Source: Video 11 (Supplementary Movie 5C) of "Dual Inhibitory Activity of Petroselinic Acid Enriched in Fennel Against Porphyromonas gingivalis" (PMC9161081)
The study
The authors test a fennel seed extract, and petroselinic acid (PA, a fatty acid isolated from it), on the oral bacterium Porphyromonas gingivalis, on its secreted proteases (gingipains), and on human cells exposed to those proteases.

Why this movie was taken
It belongs to a PA concentration series (500, 1,000 and 2,000 µg/mL); this is the 2,000 µg/mL one, labelled "PA 2000". Ca9-22 cells, a human oral squamous carcinoma line, were grown as a confluent monolayer and washed. Culture supernatant of wild-type P. gingivalis was preincubated with PA for 10 min at 37°C, then added to the cells in a salt solution without serum (10% DMSO in the assay protocol). Single-panel, bright-field time-lapse; no fluorescent marker, grey levels only. One image per minute for 30 min (31 frames); the printed clock reads hours:minutes, 00:00 to 00:30. No scale bar is visible.

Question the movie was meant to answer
How does the appearance of the cell layer behave over 30 min with supernatant preincubated with this concentration of PA?

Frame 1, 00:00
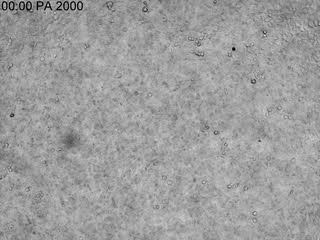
The Ca9-22 cells were grown as a confluent epithelial sheet, but at the start of recording something largely hides it. The fine, low-contrast mottling across the field resolves into almost no cell outlines, so much of it probably comes from material suspended in the fluid above the cells. In the movies of vehicle-treated supernatant and of 1,000 µg/mL PA, flat polygonal cells are visible at this time. These cells are therefore probably flat too, although this frame does not resolve their junctions.

P. gingivalis secretes gingipains, cysteine proteases that cut after arginine (Rgp) or lysine (Kgp). On gingival keratinocytes purified gingipains cleave mainly adhesion proteins, and cells round and detach within 45 min while still alive (PMC7198712). Without serum few outside protease inhibitors would restrain them. The experiment asks whether preincubation with PA prevents this.

Small refractile or dark round bodies are already scattered over the layer. They may be loosely attached or dead cells, debris, or PA droplets, since 2,000 µg/mL (about 7 mM) probably exceeds the fatty acid's solubility; a PA emulsion could also supply the haze. Their presence at time zero makes them a baseline, not evidence of gingipain damage, and PA or 10% DMSO could stress the cells independently.

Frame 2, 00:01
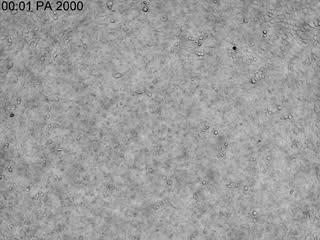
The Ca9-22 sheet remains veiled through the first minute, so its junctions cannot be judged, though no broad gap or retracting group of cells shows through. The fine mottling has rearranged almost completely in one minute, whereas attached cells should keep their pattern. This supports the idea that most of it is material drifting in freshly added fluid, possibly PA emulsion. The blurred dark patch has gone and fainter ones lie elsewhere, which fits the same motion. Most of the small round bodies keep their places, so they are probably resting on or attached to the layer.

A few bodies, including a spindle-shaped one, have sharper outlines. Early rounding would make a cell thicker and more refractile, but thinning haze or a small focus shift could do the same, so I would not call this detachment.

One minute is too short to credit PA with protection. In the vehicle movies, too, the sheet is still largely flat after one minute, probably because gingipains must cut many adhesion molecules before cell tension can part it.

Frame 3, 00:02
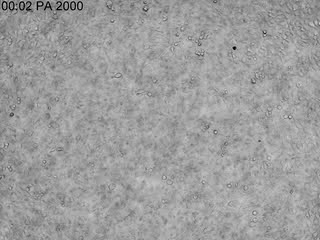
The Ca9-22 sheet still gives no sign of a broad gap or retracting edge at two minutes, but drifting haze continues to hide its borders, so the state of its adhesions is unknown. Most of the round bodies keep their positions, including the neighbouring pair near the centre, which supports the view that they rest on or adhere to the layer. The mottling and the blurred patches have shifted again, as suspended material would.

Rims look crisper on several bodies, and the spindle-shaped one now reads as an oval with a thin tail. That could be a cell thickening while one process stays anchored, but sharpening in several separate places also fits a slight focus change or less haze. Near one corner of the field some texture keeps its place from minute to minute and is therefore probably cells; if they are starting to contract, contrast should keep building there. In one vehicle movie the first scattered cells are already compact at this time, but this layer is too obscured for a fair comparison, so neither gingipain damage nor protection by PA can be inferred.

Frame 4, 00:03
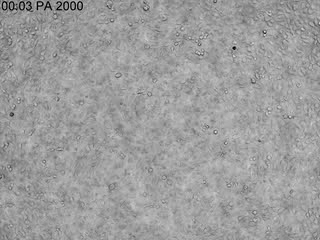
The Ca9-22 cells are beginning to show through near one corner of the field, where the texture that holds its place is stronger and spreads a little further at three minutes. Slight thickening of cells as they begin to contract could produce this, and so could thinner haze or a small focus change. No broad gap or retracting edge is visible, but most of the sheet is still too veiled for its junctions to be judged. In one of the two vehicle movies, cells across much of the field are already compact and separate by this time. A delay with PA is possible, though the poor view weakens the comparison.

The former spindle now appears as a plain oval without its tail. If it is a cell, it may have drawn in its last process as anchorage weakened, though the tail may only have lost contrast. Elsewhere a faint body has become a clear ring in place, while one member of the central pair has faded. These opposite changes argue against uniform rounding and fit bodies at different heights under shifting haze.

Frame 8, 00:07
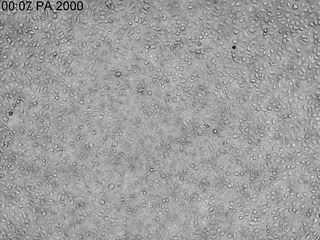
The Ca9-22 cells now emerge as separate compact bodies across much of the sheet. Between three and seven minutes, small round or oval outlines with bright centres appear minute by minute, densest toward the edges of the field and sparser near its centre. The bodies present since the start gain no contrast over the same minutes, so clearing haze or refocusing alone is an unlikely explanation; the earlier corner texture was probably an early part of this change.

Each cell is probably becoming thicker and bending more light, as happens when weakened adhesions let actomyosin tension round it up. The 1,000 µg/mL movie, where haze is thinner, shows flat polygons turning into such bodies over these minutes. Residual gingipain activity could do this, but so could membrane or osmotic stress from PA or 10% DMSO. The edge-first order also appears in the vehicle, lower-dose and fennel-extract movies, so shared illumination or optics probably contributes, and it says little about local adhesion.

No broad gap has opened and cells stay in place. By seven minutes one vehicle layer is opening bare gaps and the other has broken into loose cells and small clusters, so here rounding is milder so far.

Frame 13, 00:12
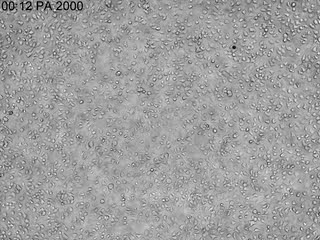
The Ca9-22 cells keep rounding, and the change now fills in through the middle of the sheet. Between seven and twelve minutes, more compact outlines with bright centres and dark rims appear gradually in the central region, although it still lags behind the periphery. The lag looks more like delayed onset, or weaker optical contrast there, than lasting resistance. Bodies present from the start have not gained contrast, so a general focus shift explains this poorly.

Outlines become distinct at different times in neighbouring places. Such a slow, staggered response fits cumulative loss of adhesions, each cell probably contracting once too few anchors remain. It fits less well with a purely osmotic jolt, which should act sooner and more uniformly. Residual gingipains and slower PA or DMSO toxicity both remain possible.

Small smooth patches lie between rounded cells, but they could be flat cells, haze or bare substrate. I see no sheet peeling or mass detachment. In the vehicle movies, by contrast, cells at twelve minutes have pulled into clumps and strands with clear bare substrate between them. Here the cells round where they stand, so they probably keep more of their grip on the substrate.

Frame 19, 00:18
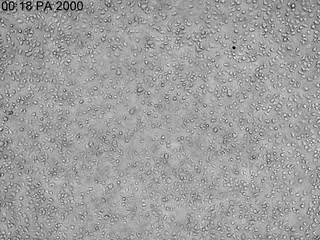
The Ca9-22 cells continue to round, and the centre is catching up with the periphery. Compact, bright-centred outlines now occupy more of the central region, including some places that looked smooth at twelve minutes. Those places were therefore probably covered by flat or hazed-over cells rather than bare, though a few smooth patches remain ambiguous. Much of this difference is present by fifteen minutes, and the next three add little, so the response may be slowing as fewer flat cells remain.

Most outlines hold their positions, with no peeling sheet or widening gap. A few dark-rimmed bodies fade or go; these may be loose cells or debris. Cells have probably lost enough adhesion to contract while keeping some anchors to the substrate. In the vehicle movies cells are still shifting and gathering into clumps over these minutes, so the difference is in what follows rounding.

PA at this dose has not kept the layer flat, but the cells are not pulling together as they do without it. Partial gingipain inhibition could explain that, and so could cells too stressed by PA or DMSO to contract and move; without supernatant-free controls they cannot be separated.

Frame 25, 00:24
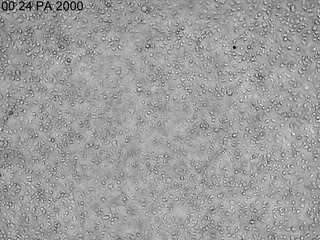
The Ca9-22 cells have largely settled into their rounded state: between eighteen and twenty-four minutes, the layer changes far less than it did between three and twelve. This supports the earlier suspicion that the response was slowing, probably because most cells able to contract quickly had already done so. The centre still shows fainter outlines than the periphery, but so do centres in the other movies of the series, so this need not mean that cells there keep more adhesion.

A few cells still change individually. One beside a small cluster gains a thick dark rim by twenty-one minutes and keeps it, as a late-rounding cell would, and another dark-rimmed ring becomes conspicuous elsewhere by twenty-four, though that one could be a settled body. Most neighbours hold their positions, with no sheet peeling, so residual anchors probably outlast the loss of flat shape. Smooth patches vary from minute to minute, partly with image compression, and are not evidence of gaps.

A plateau could mean spent or inhibited protease, exhausted responders or cells arrested by PA or DMSO toxicity; rounding alone cannot distinguish these.

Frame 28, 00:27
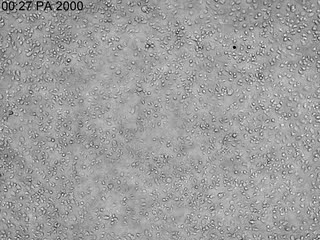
The Ca9-22 cells remain in their rounded state, with no clear further advance over these three minutes: the same compact, bright-centred outlines and small clusters persist, and the centre still lags behind the periphery. The few apparent gains and losses are no larger than the minute-to-minute flicker, so the plateau continues.

Blurred shadows shift across the layer while the outlines beneath them stay put. If the shadows are suspended material, the fluid is still moving and most cells are probably held by residual substrate contacts, although settled loose cells could also rest in place without being anchored.

Earlier notes treated nearly all these outlines as cells, but PA droplets could contribute. Droplets fit less well as the main explanation, because a fatty acid lighter than water should tend to rise, drift or merge, whereas these outlines hold fixed positions. The stable shape shows neither recovery nor progression to sheet loss, and does not reveal whether the cells are alive.

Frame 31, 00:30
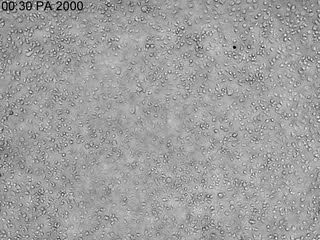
The Ca9-22 layer ends the recording in the same plateau: most compact outlines hold their positions and no sheet peels away. Contrast slips slightly over the last minutes, most noticeably in the centre, while the outlines stay where they are. Passing haze or a little defocus explains this better than cells spreading again. Local change has not stopped entirely: below and to one side of the centre a ring that was faint at twenty-four minutes has a heavier rim at thirty. It may be a late-rounding cell, though settling material could add contrast.

Over thirty minutes, the cells have gone from barely visible to widely rounded, mostly between three and twelve minutes, without visible recovery or mass detachment. They probably lost enough adhesion or spreading tension to round while keeping some substrate contacts. Both vehicle layers end very differently, with rounded cells heaped into clumps and strands and wide bare areas between them.

PA at this dose therefore did not preserve the flat appearance, but the layer did not break up as it does with vehicle-treated supernatant. That fits partial restraint of gingipains. PA or DMSO stress could still cause some of the rounding, and only PA without supernatant would show how much.

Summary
Ca9-22 cells normally stay flat because cadherins join neighbours and integrins grip the matrix, balancing actomyosin tension. Gingipains are known to cleave adhesion proteins on gingival keratinocytes, which round up and detach within 45 min (PMC7198712). Here the sheet was barely resolved from 00:00 to 00:02, hidden by mottled haze that rearranged every minute and was probably suspended material such as PA emulsion. Texture that held its place strengthened near one corner by 00:03, and by 00:07 small bright-centred outlines had emerged across much of the sheet, densest toward the field edges. They filled in through the centre by 00:12. Change slowed after about 00:15 and was slight from 00:18 to 00:30, apart from individual late changes and a small late loss of contrast. Outlines held their positions, with no sheet peeling or broad gap opening. Cells probably rounded while keeping some substrate contacts. Bodies visible from the start gained no contrast while the new outlines grew, so clearing haze or refocusing alone is unlikely to explain them. The movie shows altered appearance, not molecular cleavage or viability, and the cause could be residual gingipain activity, PA or DMSO stress, or a combination.

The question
The layer does not keep its initial appearance with supernatant preincubated with 2,000 µg/mL PA. It is nearly featureless at 00:00 to 00:02, widely covered by compact outlines at 00:12, and similar at 00:24 and 00:30, without recovery or mass detachment. Compared with vehicle-treated supernatant the outcome is clearly milder. Both vehicle layers round within about 3 to 7 min, show bare substrate by 12 min and end as clumps and strands of cells. Clearly open substrate roughly quadruples between 12 and 29 min there and hardly changes here. Cells at 500 and 1,000 µg/mL PA also round and then stay largely in place. PA therefore probably limits break-up of the layer more than rounding itself. Image contrast falls with each higher dose, but haze contributes to that at 2,000 µg/mL, so it is not a clean dose response. Each PA dose has one movie, and PA-only and DMSO-only movies are missing, so restraint of gingipains cannot be separated from effects of PA on the cells.

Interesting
1. Rounding and break-up come apart: the cells round but do not move together into clumps. PA may spare enough gingipain-sensitive anchors, or it may stiffen or poison cells so that they cannot contract further. Confidence: high for the difference, low for its cause. Measure Rgp and Kgp activity, stain integrins and cadherins, and test viability and attachment after a gentle wash, with PA-only and DMSO-only controls.

2. The outlines appear first toward the edges, and the centre stays fainter at 00:30. All six movies compared, including both vehicle ones, show the edge-first order, so illumination or field optics is the likeliest source and local adhesion or mixing a weaker one. Confidence: moderate. Repeat with focus stacks and a stage shift that moves the same cells across the field.

3. Some sites change late. In the kymograph, an outline with an already bright centre gains a pair of dark bands, its rim, gradually from about 00:17 to 00:25 rather than in one step. This could be a cell rounding further after crossing its own adhesion threshold, or material settling on it. Confidence: moderate for the late change, low for its identity. Image membrane-labelled cells with a dead-cell dye and labelled PA to separate rounding, death and droplets.

